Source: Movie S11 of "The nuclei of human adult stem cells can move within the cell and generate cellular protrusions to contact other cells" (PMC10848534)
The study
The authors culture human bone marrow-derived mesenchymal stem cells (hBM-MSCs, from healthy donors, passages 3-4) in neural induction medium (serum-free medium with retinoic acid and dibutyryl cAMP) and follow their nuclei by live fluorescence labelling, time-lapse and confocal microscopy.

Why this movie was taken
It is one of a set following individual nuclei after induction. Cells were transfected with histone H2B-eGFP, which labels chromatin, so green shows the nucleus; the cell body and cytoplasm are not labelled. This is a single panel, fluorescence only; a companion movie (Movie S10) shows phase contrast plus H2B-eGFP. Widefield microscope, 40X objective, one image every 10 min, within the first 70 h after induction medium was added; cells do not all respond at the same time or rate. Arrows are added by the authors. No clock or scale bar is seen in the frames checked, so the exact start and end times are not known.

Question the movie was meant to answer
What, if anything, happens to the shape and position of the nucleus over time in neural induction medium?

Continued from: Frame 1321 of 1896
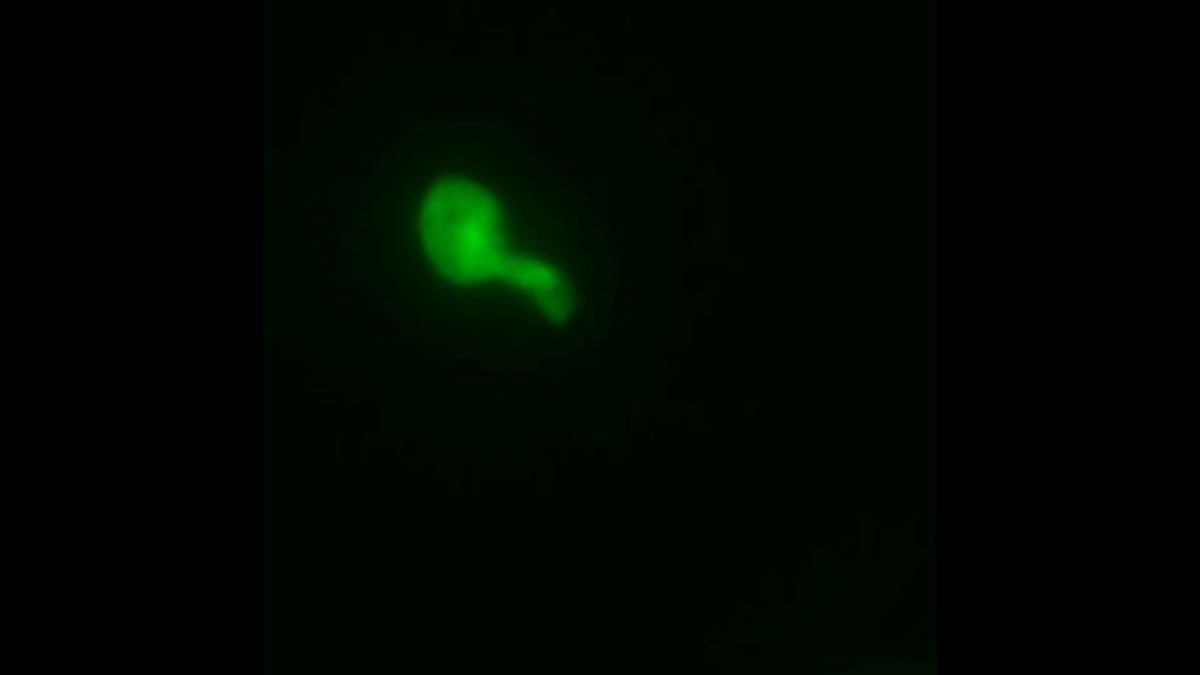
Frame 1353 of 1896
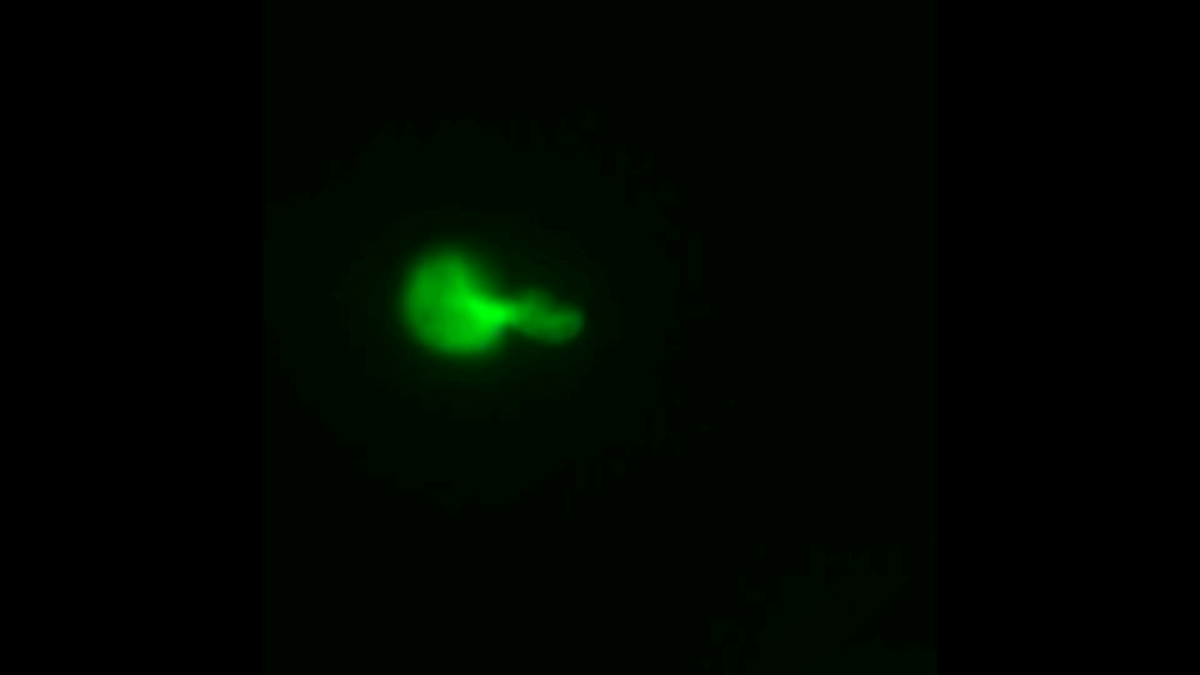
The nucleus hinges at its neck: the large lobe moves by more than half its diameter while the small lobe's tip shifts much less, so the line between them turns by about 30°. Most of the turn comes in one fast step after midway, followed by a partial swing back. This strengthens the idea that the small lobe is held separately, probably through cytoskeletal links; in the companion phase-contrast movie of this cell it lies inside a rounded body rather than in a narrow process.

The neck first shows as a broad, bright tube, then pinches to a narrow waist as the small lobe straightens and finally spreads into a dim, uneven lobe. An intense H2B wedge now fans from the waist into the large lobe. Chromatin is probably crowded or folded there, and some may be squeezed between lobes, although the blurred large lobe suggests that tilt or defocus contributes. H2B remains continuous, so the lobes have not visibly separated.

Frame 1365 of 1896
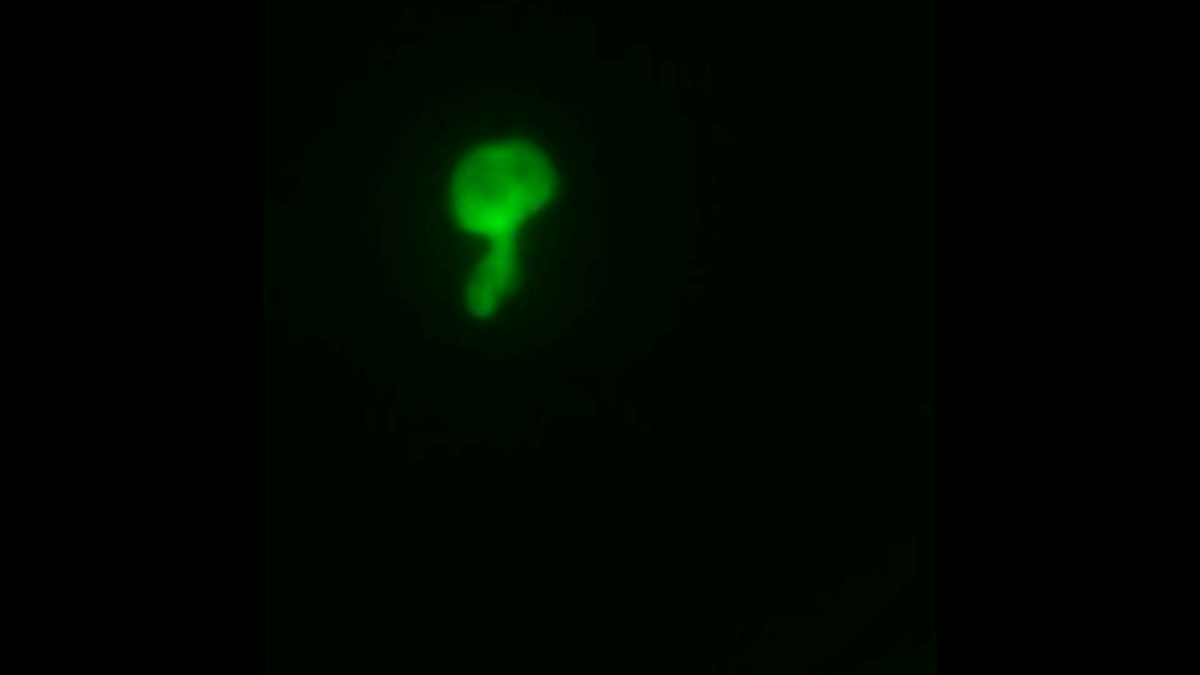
The whole two-lobed nucleus turns by roughly 90° in one sense within 20 min, about 60° of it in the second 10 min, and its large lobe travels nearly its own diameter. This time the small lobe's tip moves about as far, which weakens my earlier view that the small lobe is held back. The large lobe's asymmetric shoulder turns with the neck, so the nucleus rotates much as a unit rather than only hinging. In the companion phase-contrast movie of this cell, thin attachments at the cell's margin stay on the same side through this turn while the cell surface bulges over the large lobe's new position. The nucleus is therefore moving inside the cell, probably by microtubule motors or actin acting through LINC complexes, rather than being carried round by it.

The small lobe also becomes slimmer and bends in the direction of the turn, so its tip may be pulled or pushed ahead. The intense H2B wedge dims and shrinks to the base of the neck, while mottling and a dark, nucleolus-like gap reappear in the large lobe. Crowding there was therefore reversible, or partly tilt and defocus. Chromatin stays continuous through a somewhat fuller neck, with no progress toward separation.

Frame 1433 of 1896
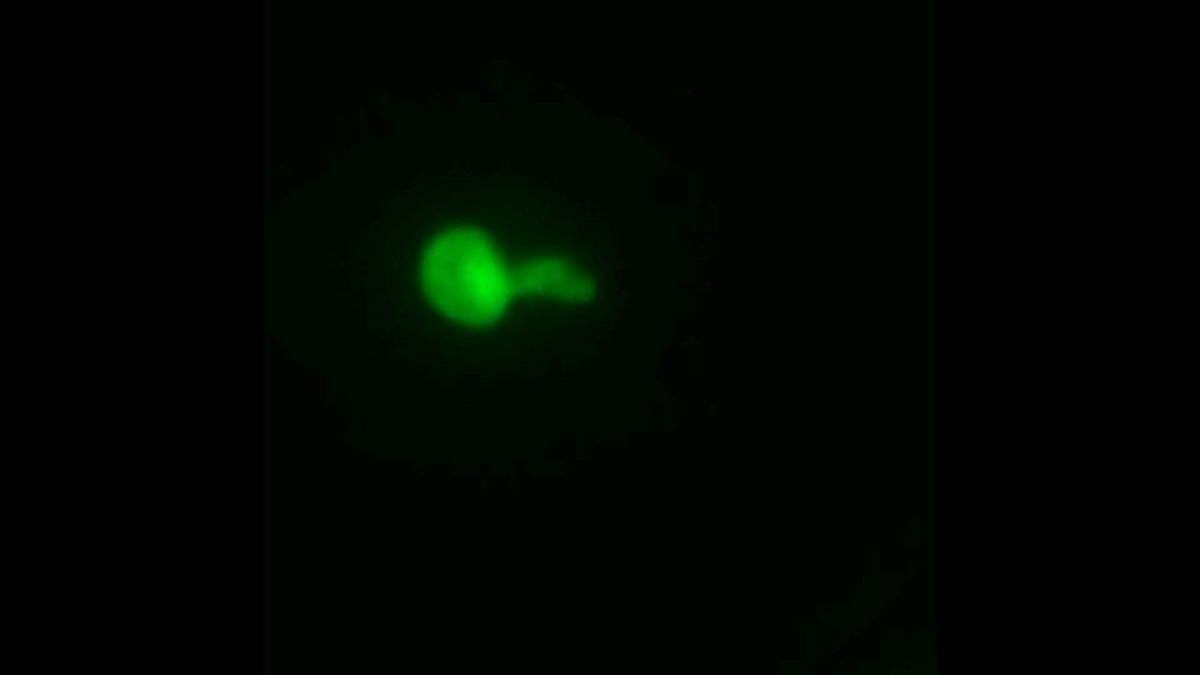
The two-lobed nucleus reverses its rotation. It first carries on about 40° in its previous sense for 20 min, then swings back by roughly 130° over the next 70 min. The return is gradual at both ends, with one fast step of about 45° in 10 min in the middle. The large lobe ends about two-thirds of its diameter from its turning point. Its flattened, neck-bearing face turns with the small lobe, so the nucleus again rotates largely as a unit. A reversible torque, perhaps from opposing microtubule motors or shifting actin flow acting through LINC complexes, would explain this; in neurons, nesprin-2 recruits both kinesin-1 and dynein to the nucleus (PMC11310688).

The small lobe stays bent toward the same side even though its tip now trails the turn. This weakens my idea that the tip was being pulled or pushed ahead; the bend may be part of the lobe's own shape.

The small lobe dims slightly while H2B signal broadens across the large lobe's neck-facing side. That could be renewed chromatin crowding, but tilt or defocus may contribute. Chromatin remains continuous through the neck, with no fragments or resolved chromosomes.

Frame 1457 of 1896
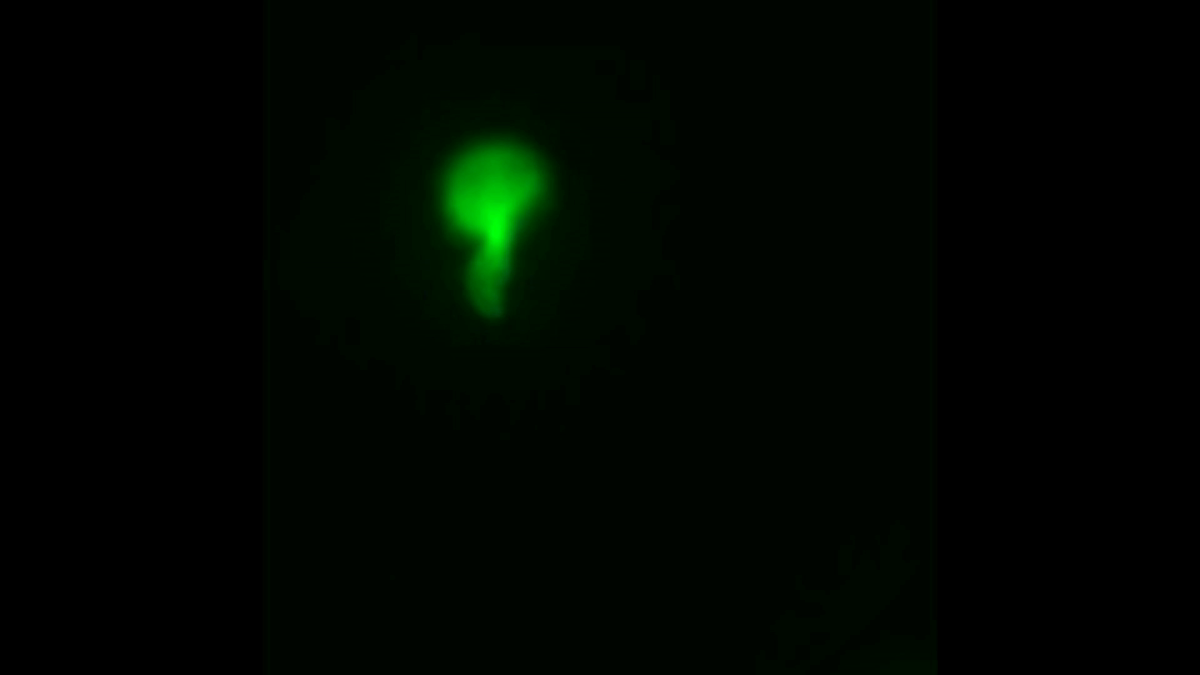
The two-lobed nucleus mostly holds its position for 20 min, then reverses rotation again in one fast step. Early on it only shifts slightly as the large lobe draws out toward the neck; then the line between the lobes swings by roughly 75° in 10 min, opposite to the last turn. The large lobe travels about two-thirds of its diameter and the small lobe's tip somewhat farther, so the nucleus is turning rather than hinging about a held tip. The pause and burst suggest alternating torque, from motors or actin acting through LINC complexes. In the companion phase-contrast movie of this cell a bleb keeps its side of the cell through the step, so the whole cell has probably not turned.

The large lobe's flattened face keeps its place beside the neck, yet the small lobe now curves to the opposite side. So its bend is not a fixed part of its shape; the small lobe probably twisted or re-bent at a pliant neck.

H2B gathers into an intense ridge running from the large lobe into the neck. Chromatin is probably crowded or folded there, perhaps under tension, although the blurred large lobe suggests tilt or defocus too. The bridge stays continuous.

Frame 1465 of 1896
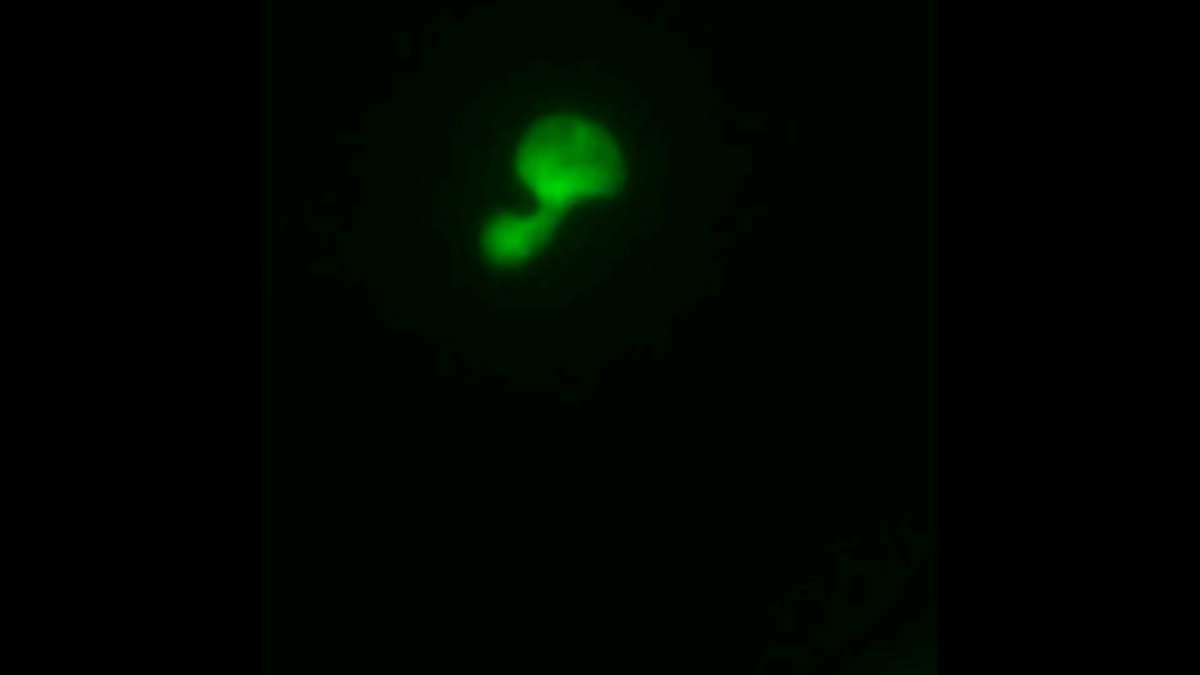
The two-lobed nucleus moves again within a single 10-min step and probably rolls about its long axis. Its large lobe travels about two-thirds of its diameter and the small lobe rather less, while the line between them turns by about 35°. The large lobe's shoulder and the small lobe's curve have both switched sides, making the outline nearly a mirror image. Independent re-bending at a pliant neck could also explain this, but a roll accounts for both changes at once. Torque from motors or actin acting through LINC complexes could drive it.

The intense H2B ridge fades to a modest band at the neck's base as the large lobe regains a sharp edge and mottled chromatin. Crowding there was therefore brief, or partly tilt and overlap. The small lobe becomes shorter, rounder and brighter but blurred, so it is probably thicker or tipped out of the focal plane. The narrow neck still carries continuous chromatin, with no separation.

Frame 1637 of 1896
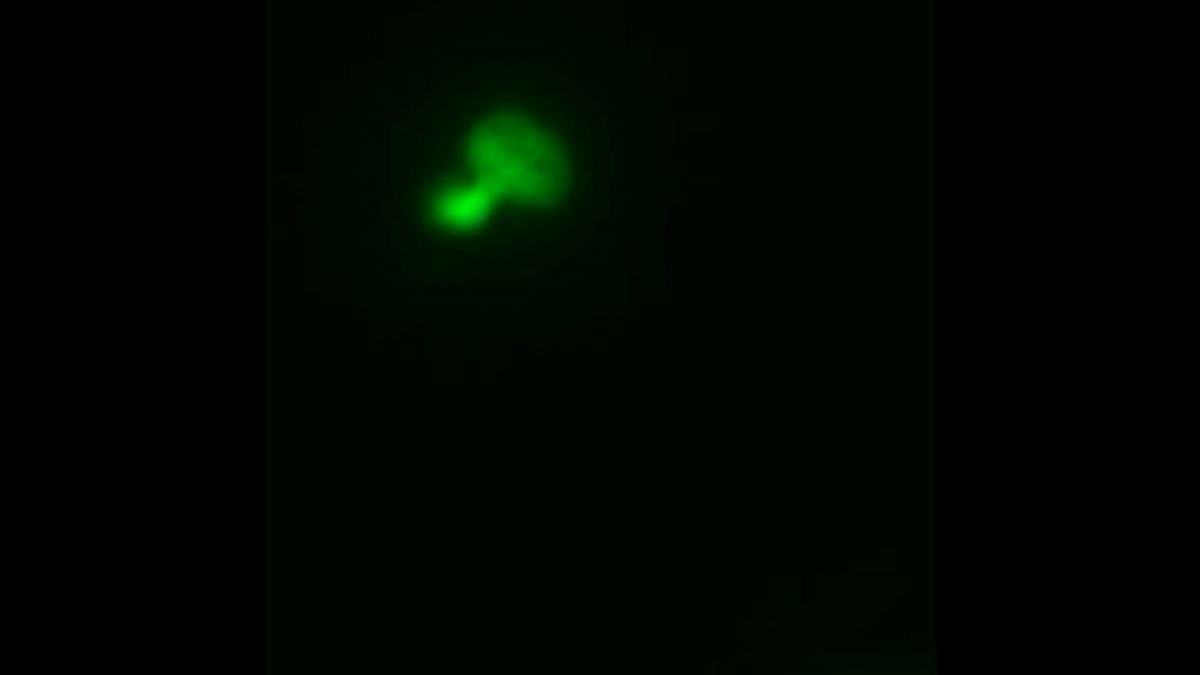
The two-lobed nucleus swings back and forth repeatedly and probably rolls in three dimensions, with no progress toward division. Over almost four hours the line between the lobes changes direction several times across a range of about 110°, and in one 10-min step it turns by roughly 85°, just after the whole nucleus blurs. The small lobe also switches repeatedly between two appearances. When extended it is slim, dimmer and sharp; at other times it shortens into an intense, blurred spot, once lying directly against the large lobe and once shrinking to a compact round dot on the neck. Because each earlier spot stretches out again within tens of minutes, the brightening is probably H2B seen end-on through a tipped lobe rather than lasting chromatin condensation. The lobe is bright again now, so this last episode has yet to reverse.

The large lobe's shoulder switches to the opposite side, passing through nearly symmetric mushroom stages, and switches back by the end. This strengthens the roll explanation, although a pliant neck could add bending. Shifting forces from motors or actin acting through LINC complexes could drive it. In the companion phase-contrast movie of this cell, blebs keep their side of the cell while the nucleus swings, which argues against rocking of the whole cell.

The large lobe shows mottled interphase chromatin, which argues against apoptosis, and H2B remains continuous through the neck.

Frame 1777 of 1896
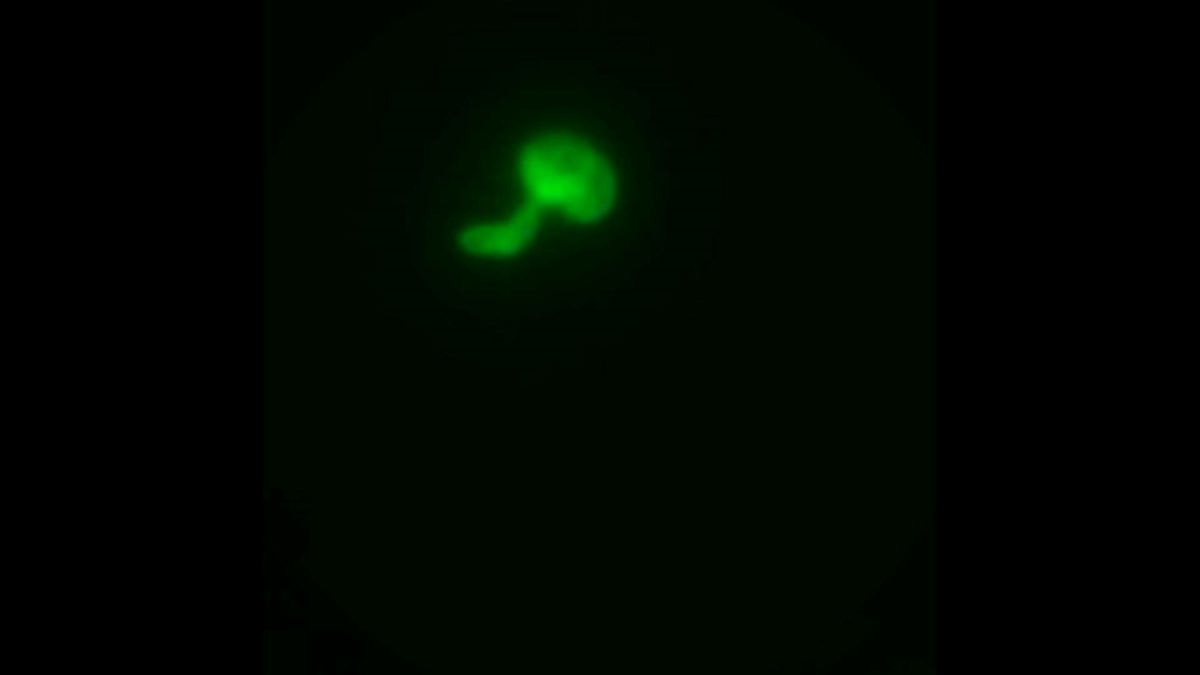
The two-lobed nucleus keeps rocking, and its small lobe re-extends on a slender neck. The compact, bright lobe lengthens, sharpens and dims as the line between lobes swings by roughly 45°, then swings back by about 35° and nearly holds its direction. This resolves the pending episode: the brightening reversed, supporting a tipped lobe seen partly end-on rather than lasting condensation. The lobe brightens and blurs again during the backswing, then curls and shortens before ending slim, in focus and bent at an elbow.

The large lobe's shoulder switches sides and returns, which fits continued rolling, but the changing elbow also points to real bending at a pliant neck. Motors or actin acting through LINC complexes, or movement of the unlabelled cell, could drive both.

Mottled chromatin and nucleolus-like gaps persist in the large lobe, as expected in interphase. H2B gathers at the neck's base, probably from crowding or overlap, and remains continuous through the neck. The long, narrow bridge has therefore not led to visible separation.

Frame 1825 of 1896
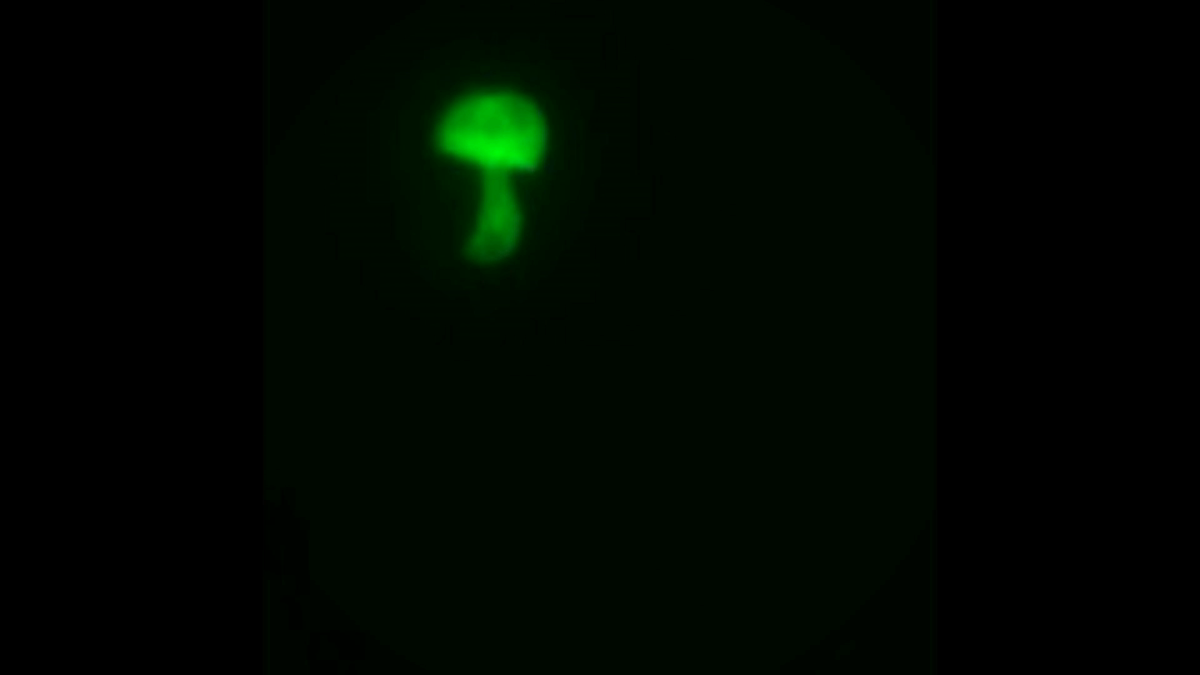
The two-lobed nucleus swings about its small lobe. The large lobe travels about 60% of its own diameter while the small lobe's tip barely moves, turning the line between lobes by roughly 50° in total, with brief backswings and a fast last step. This revives the earlier idea that the small lobe is sometimes held by cytoskeletal links. In the companion phase-contrast movie of this cell, the small lobe lies in broad granular cytoplasm and the large lobe bulges the cell's edge, so confinement in a narrow part of the cell is not the reason.

The elbow opens early into a gentle curve, which supports real bending at a pliant neck, and the small lobe's end spreads into a dim, probably thin foot. The large lobe becomes a nearly symmetric mushroom with a flat face around the neck. H2B along that face brightens, fades as the lobe tapers into the neck, then brightens again as the face flattens. Chromatin there is probably seen through a folded or overhanging rim as the lobe tilts, rather than lastingly condensed. Mottled interphase chromatin persists, and the neck remains continuous without separation.

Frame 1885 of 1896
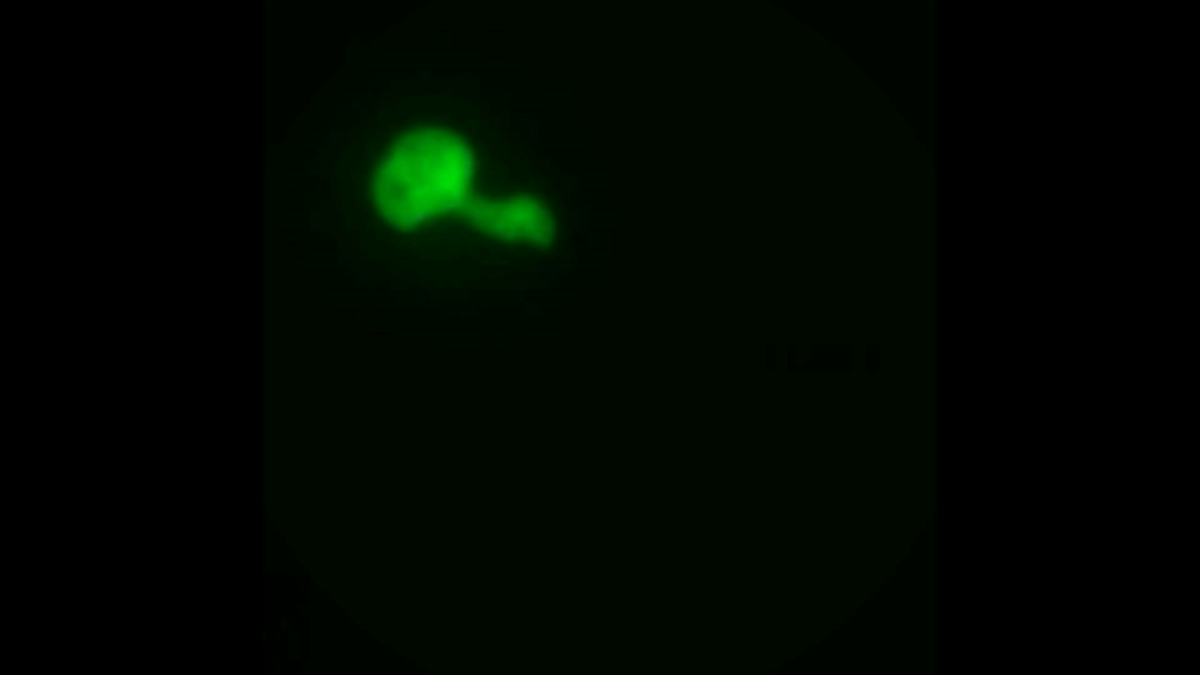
The two-lobed nucleus swings again, this time pivoting near the small lobe. The line between the lobes changes little at first, then turns by about 65° in total, mostly in a mid-interval burst that slows near the end. The large lobe travels well over half its diameter, while the small lobe's centre moves less than half as far and its tip sweeps outward. This weakens the idea of a tip held in place; a pivot nearer the small lobe's middle fits better. In the companion phase-contrast movie of this cell, marginal fibres and a bleb keep roughly their places while the cell's bulge follows the large lobe, so the nucleus moves within the cell and reshapes it rather than being carried round.

A shallow cleft forms in the large lobe opposite the neck, turns with it and largely smooths out. This probably reflects brief cytoskeletal pressure on a pliant envelope, rather than a third lobe. H2B along the flat face becomes a patch at the neck's base as the neck comes to sit near one edge, consistent with rolling.

Mottled interphase chromatin and a continuous bridge persist, so near the movie's end the nucleus is still mobile and lobed, without visible division or fragmentation.

